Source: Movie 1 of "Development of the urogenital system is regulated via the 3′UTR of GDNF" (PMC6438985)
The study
The authors use mice in which the 3′UTR of Gdnf is replaced, so that more GDNF is made in the cells that normally express it. They compare the kidneys, ureters and reproductive tracts of these mice with wild type, using stained tissue and cultured embryonic kidneys.

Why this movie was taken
It is the wild-type control for a second movie of a Gdnf hyper/hyper kidney. A kidney rudiment from an E11.5 mouse embryo is grown as an explant and imaged with an epifluorescence microscope. The Hoxb7CreGFP transgene puts GFP in the nephric duct and its derivatives, including the ureteric bud epithelium, which appears bright on grey; the surrounding tissue is not specifically labelled. At this stage the wild-type ureteric bud is T-shaped; the paper calls the stretch between nephric duct and tips the trunk. Single panel, 21 frames. The matching figure describes 24 h of culture, but the frame interval is not given and no clock or scale bar is visible in the frames supplied.

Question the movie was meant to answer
How do the tips and the trunk of the ureteric bud change in shape and length over time in a wild-type kidney?

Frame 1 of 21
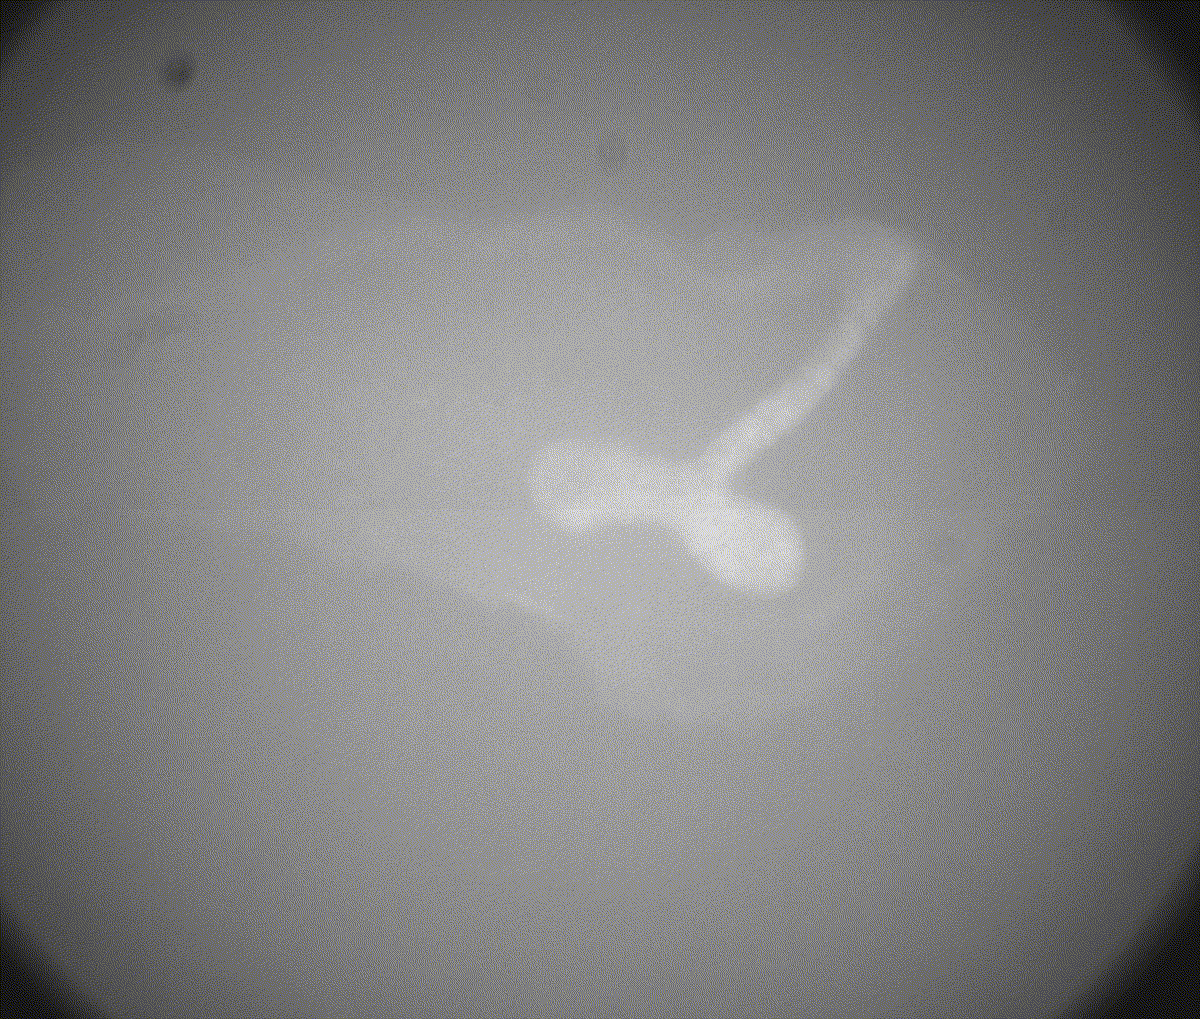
The ureteric bud has completed its first branching and sits as a T inside the metanephric mesenchyme. Hoxb7CreGFP marks its epithelium: a slender trunk runs in from near the explant edge and splits into two swollen tips. A faint line continues from the trunk's outer end just inside the nearer margin, probably the nephric duct lying out of focus. The mesenchyme is unlabelled and shows only as a faint hazy outline.

From other work, cap mesenchyme around the tips secretes GDNF, which activates RET and its co-receptor GFRα1 on tip cells. RET directs tip cells toward sites where new tips form, with little direct effect on their division, while cells that lag behind contribute to the trunk (PMC4760680), the future ureter and collecting ducts. The tips in turn sustain the nephron progenitors and induce some of them to form nephrons. The wild-type explant shows how normal GDNF dosage divides growth between tips and trunk, the baseline for the hyper/hyper kidney.

The trunk is already long and much narrower than the tips, consistent with growth concentrated in the ampullae. The arms are unequal: one is short and round, while the longer one ends in a broad, blunt face with a slight corner, perhaps preparing to split again. A single projected view cannot exclude that tilt causes this difference.

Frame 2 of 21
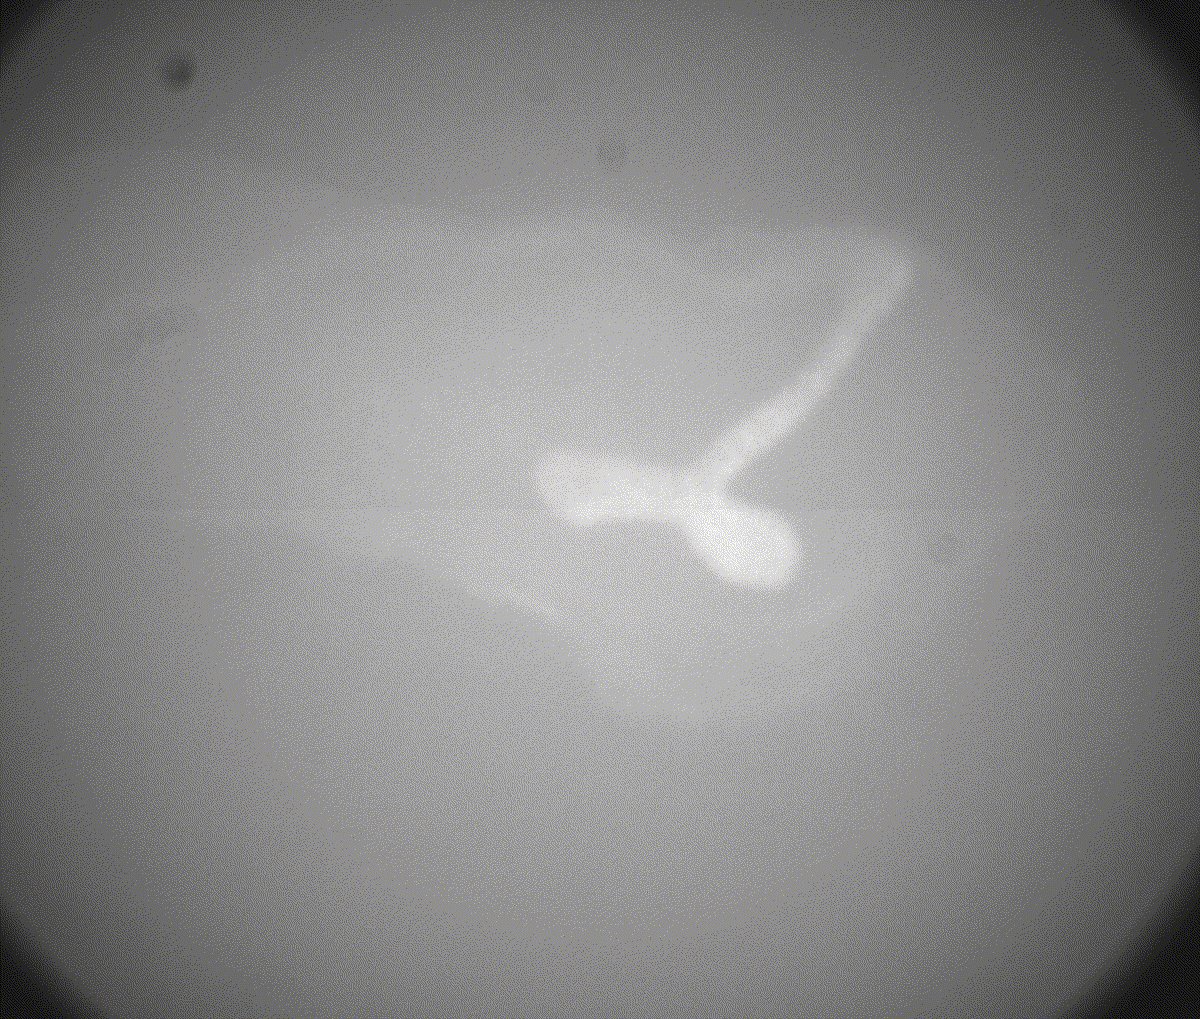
The ureteric bud briefly draws in rather than growing: the longer arm's ampulla narrows by about a fifth across its axis, the shorter arm's bulb by somewhat less, and the arms and trunk keep nearly the same length or shorten by a few percent. It is still one trunk with two tips. As it narrows, the longer arm's rounded end becomes an oblique face with a clearer corner on the flank nearer the explant edge. A flattened ampulla often precedes a split, because growth in other kidney cultures shifts from the centre of the tip toward its two flanks. No cleft is present, though, and a shrinking tip is weak evidence for that step.

A loss of width this quick is unlikely to be cell loss. The explant may be settling on its support or contracting after handling, or the lumen may be losing fluid; a small tilt or focus change could also contribute. The trunk keeps its slender calibre, so the narrowing is mainly in the ampullae. The somewhat brighter GFP is not evidence of greater expression, since the surroundings brighten too.

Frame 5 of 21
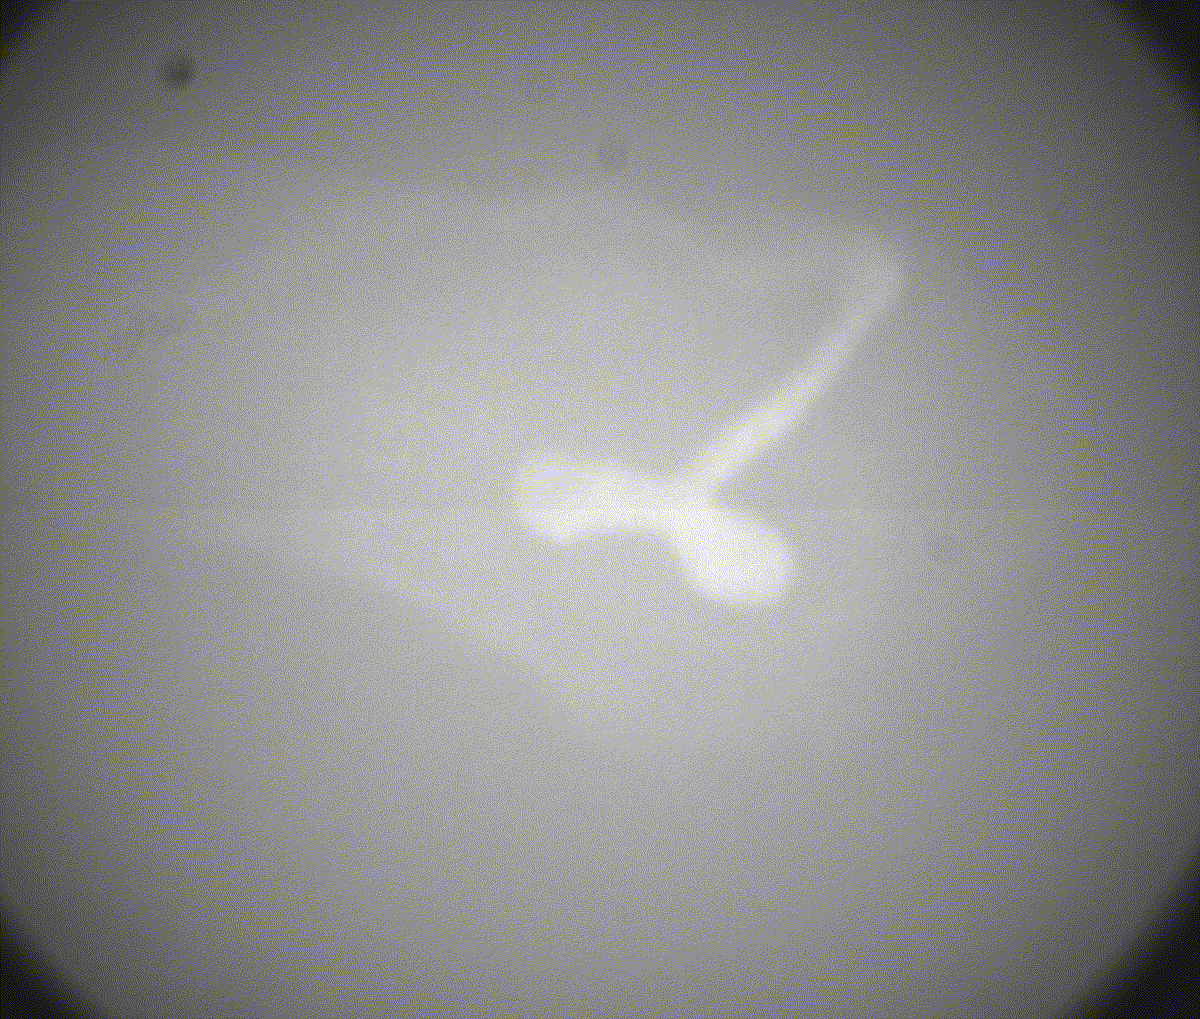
The ureteric bud's ampullae now re-expand while the trunk stays nearly unchanged. The longer arm's ampulla broadens steadily and advances a little into the mesenchyme, while the stalk behind it widens less, so the end now reads as a distinct bulb. Its width only regains that of the first frame, so most of this swelling is recovery from the earlier narrowing. Its oblique face has become rounder, though a corner persists on the flank nearer the explant edge. With no cleft, it has not yet split. The shorter arm's bulb also swells modestly and pushes slightly beyond its starting position.

Refilling of the lumen or relaxation of the explant could explain the recovery, with some tip growth added to it; GFP shows neither lumen pressure nor cell division. The trunk keeps about the same length and calibre, and its fading outer end more likely reflects defocus than loss of epithelium.

The mesenchymal outline spreads outward and its notches smooth out, supporting the idea that the explant is flattening; that could exaggerate the tips' widening, but the scarcely wider trunk argues against flattening as the only cause.

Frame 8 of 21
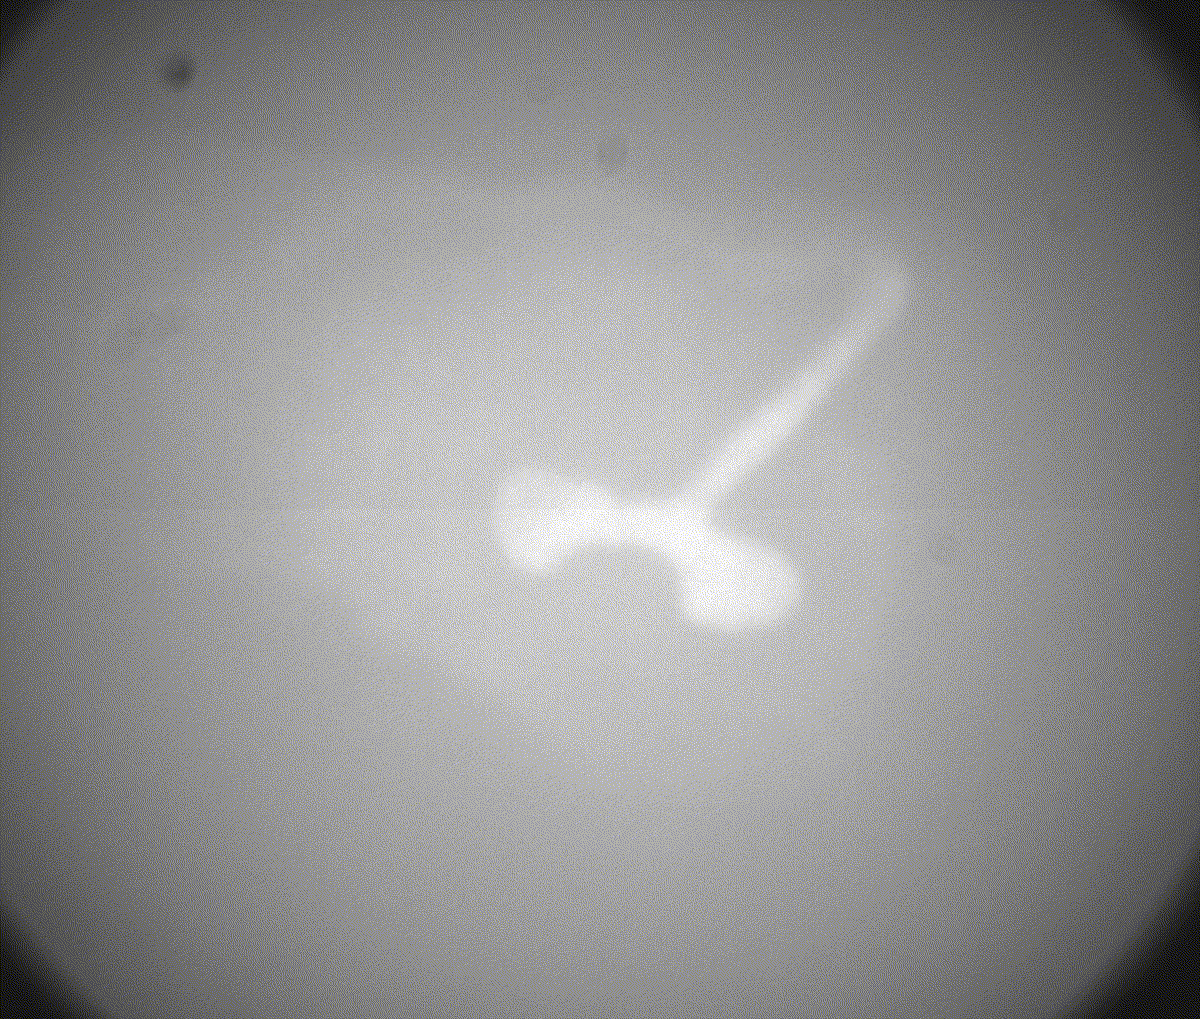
Both ampullae are now remodelling toward a second round of branching, and for the first time the shorter arm takes part. The longer arm's tip flares sideways into a broad, flattened end with two flanks, while the stalk behind it narrows by about a quarter, so tip and stalk separate clearly. The shorter arm's round bulb widens across its axis and gains a flatter outer face with a corner on the side toward the longer arm. Neither face has a cleft, so neither has yet split.

The change builds gradually, as expected if tip cells proliferate and rearrange toward the flanks. In other kidney cultures, RET-active cells compete for tip positions, and those that drop behind form the stalk (PMC4760680); that may sharpen the neck here, though GFP marks the whole epithelium and cannot show it. Neighbour exchange between stalk cells also narrows young ureteric tubules in other explants (PMC12710801), and could act here.

The trunk straightens, with little if any lengthening or thickening. The junction and tips shift together away from its outer end, so spreading of the explant or mild tension could be pulling out the bend.

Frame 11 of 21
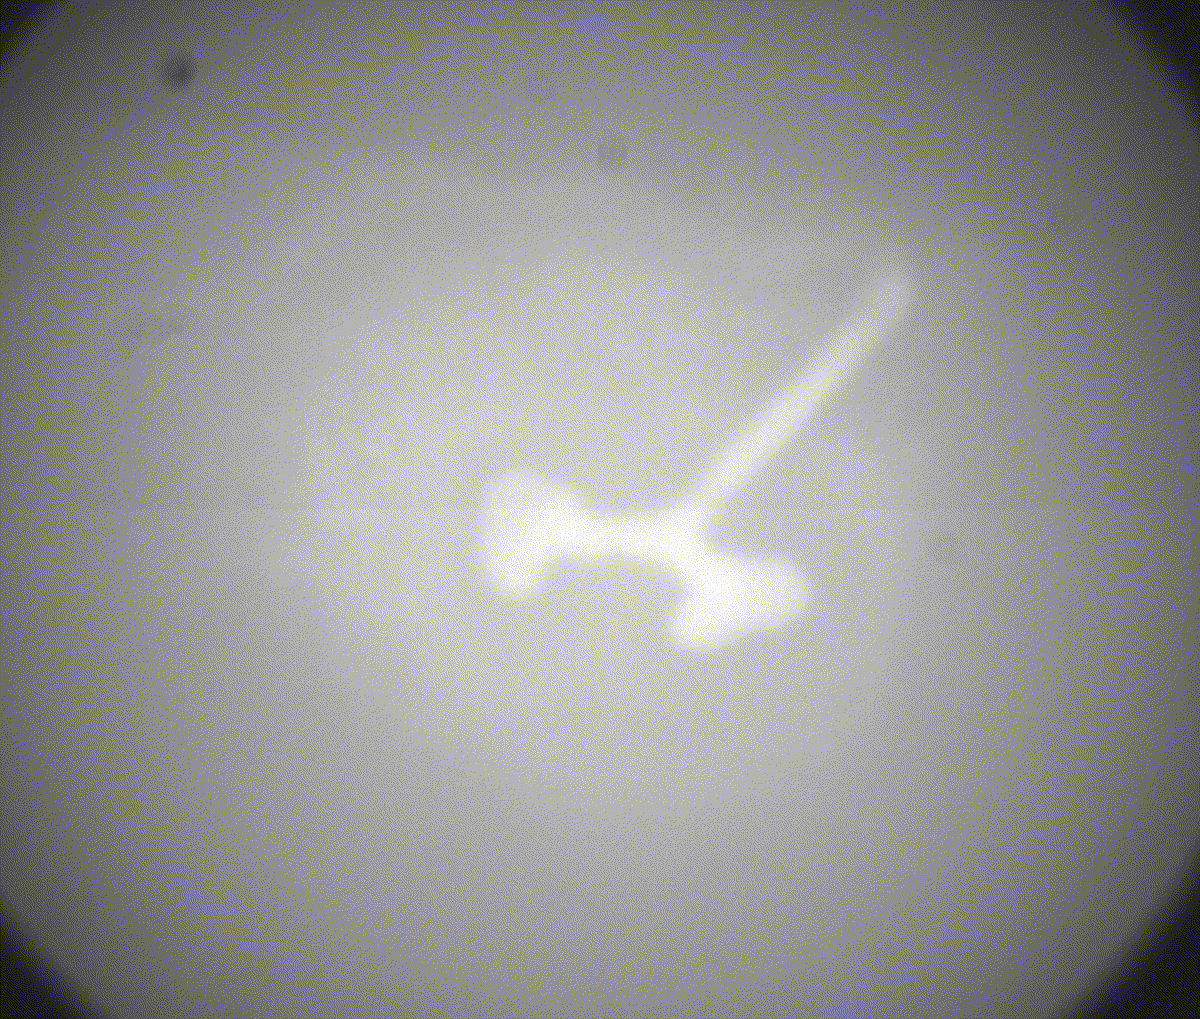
Both ampullae are now bifurcating, each turning one bulb into two daughter buds. In the longer arm, the tip spreads into a hammerhead across its stalk; the flank nearer the explant margin, away from the nephric duct, grows faster and becomes a blunt finger, while the duct-side flank stays broad. In the shorter arm, the corner facing the longer arm grows into a lobe opposite the outward-pointing one, and the face between them goes from convex to straight, with a first shallow dip. This arm started later but has caught up.

Flank growth with a stalled centre is the usual route to a ureteric bud split, probably driven by RET signalling in tip cells next to GDNF-secreting mesenchyme. The longer arm's narrow stalk also lengthens, consistent with cells left behind by the advancing tip.

The trunk keeps its calibre and gains at most a few percent in length, shifting only slightly with the junction. Such directional lobes beside a nearly unchanged trunk are hard to explain by explant flattening alone, so the tips are genuinely remodelling.

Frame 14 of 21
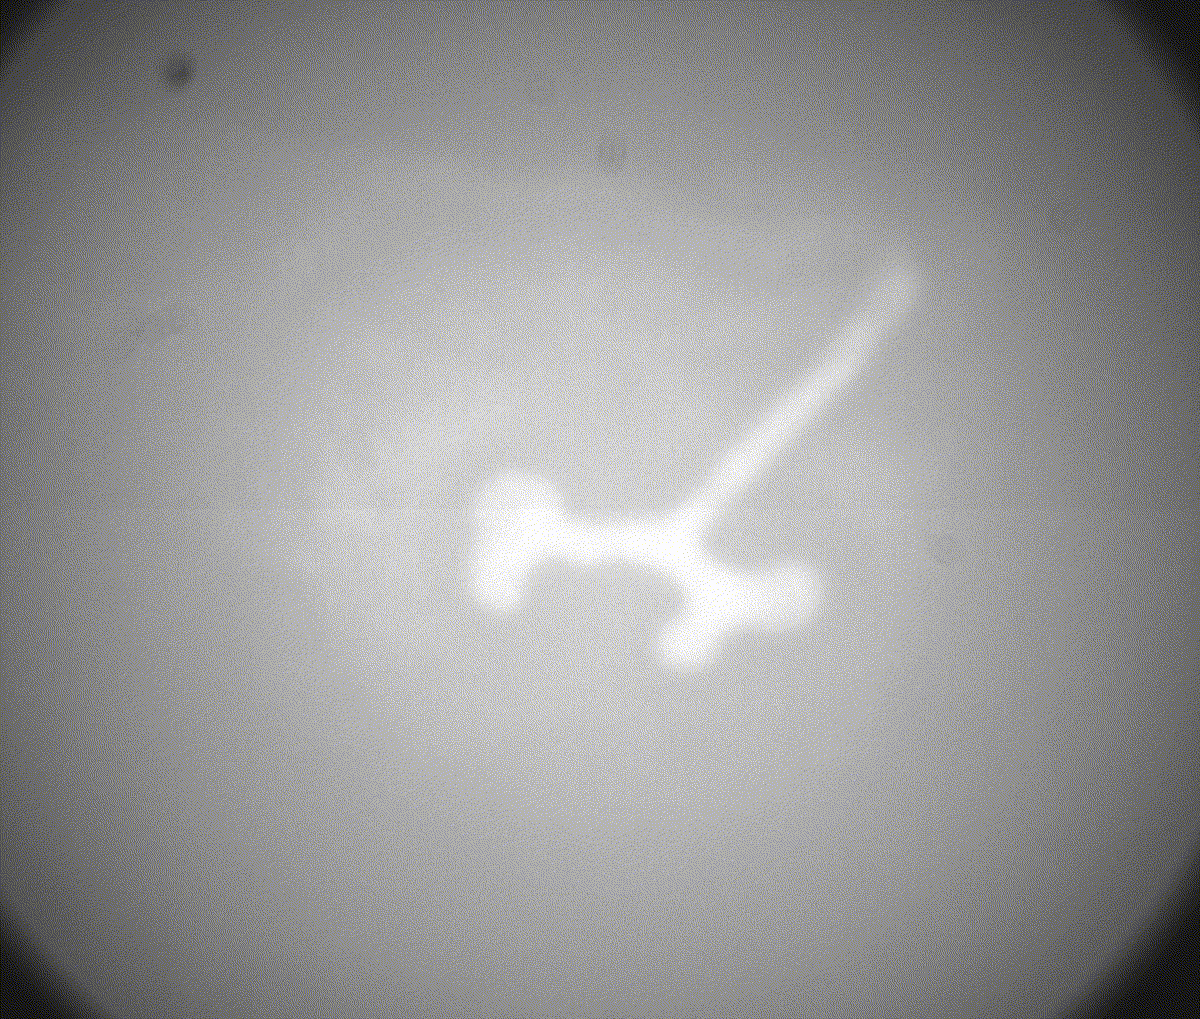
The shorter arm has now completed a recognisable split: its shallow face deepens steadily into an open cleft between two diverging daughter buds. The inner daughter, on the side toward the longer arm, lengthens into a finger with a rounded end, while its outward-pointing sister extends and swells at its tip. This arm started later but has overtaken the longer one in cleft formation, so the two tips do not share a strict timetable.

The longer arm divides more asymmetrically. Its margin-side daughter elongates and the duct-side flank rounds into a bulb, but the face between them is nearly straight, with at most a slight dent. Both daughters probably keep RET-responsive tip cells facing GDNF-producing mesenchyme, while cells in the cleft contribute to the new branch point.

The stalk behind the longer arm's tip keeps its calibre and lengthens slightly, and a very low bump appears on its side away from the trunk. The trunk stays slender but lengthens by roughly 5%; some of this could be tissue shifting, as a mild bend forms near its outer end. Wild-type growth therefore still goes mainly into new branches.

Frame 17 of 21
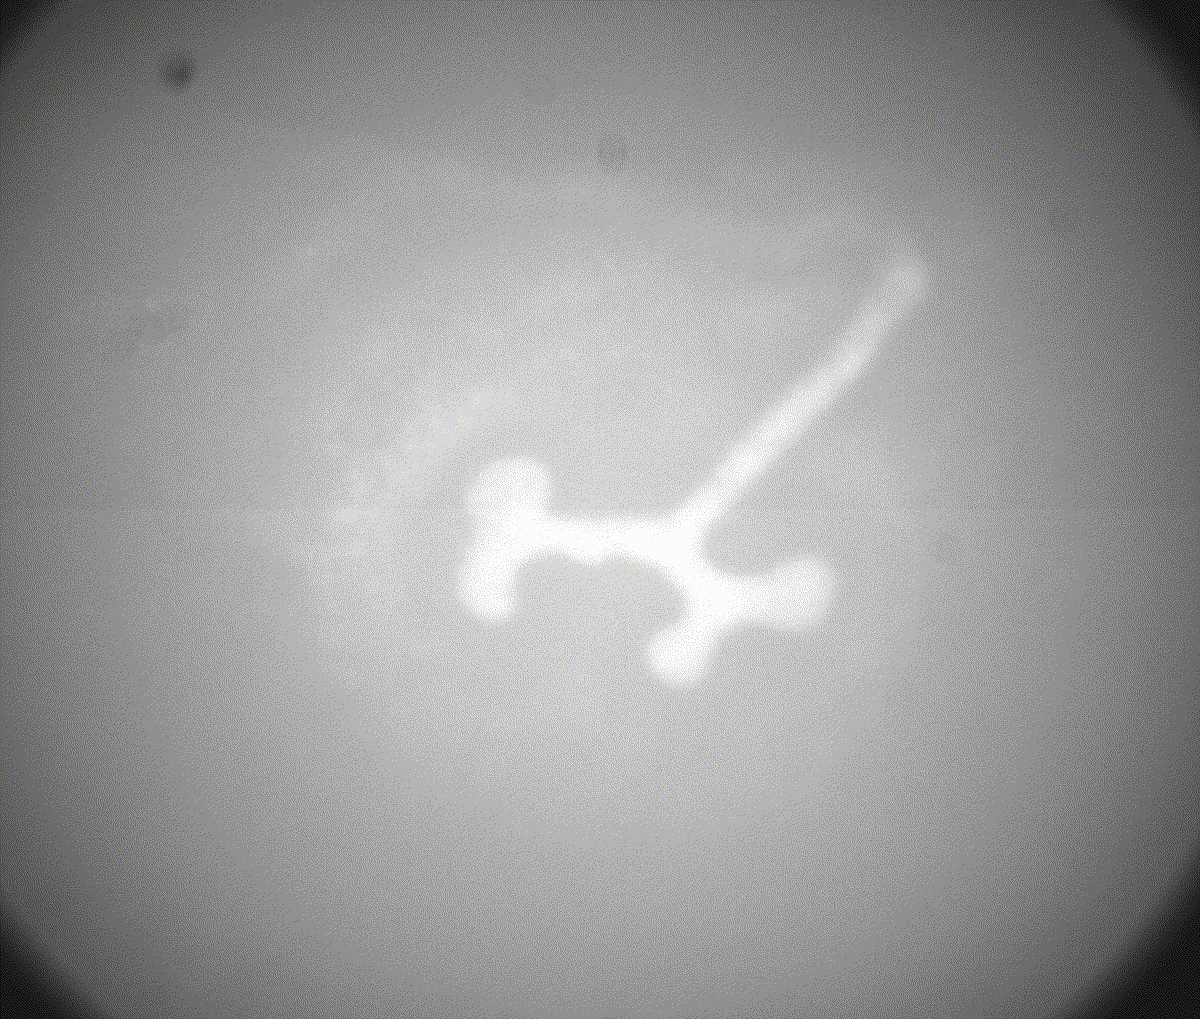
The ureteric bud has now moved from splitting its tips to lengthening the new branches, giving a tree with four tips. In the shorter arm, both daughters advance gradually away from the cleft, and each develops a rounded ampulla on a narrower neck. The outward-pointing daughter ends in a broader, slightly flattened face, possibly an early sign of another round, though no new cleft is visible.

The longer arm catches up: its two daughters extend in opposite directions, and a shallow waist sets the rounded duct-side bulb apart from the margin-side finger. Its stalk lengthens as the tip advances, fitting the idea that tip growth leaves cells behind to build stalk. The low bump on the stalk becomes slightly clearer, but sharper focus may explain this small change. In the tissue beyond the bulb, a faint curved band becomes visible across a darker gap; without a specific label its identity is unknown.

The trunk stays slender and gains little length, about 3%. Each new ampulla is probably renewing the same RET-dependent growth zone, so normal GDNF dosage still favours branches over trunk thickening.

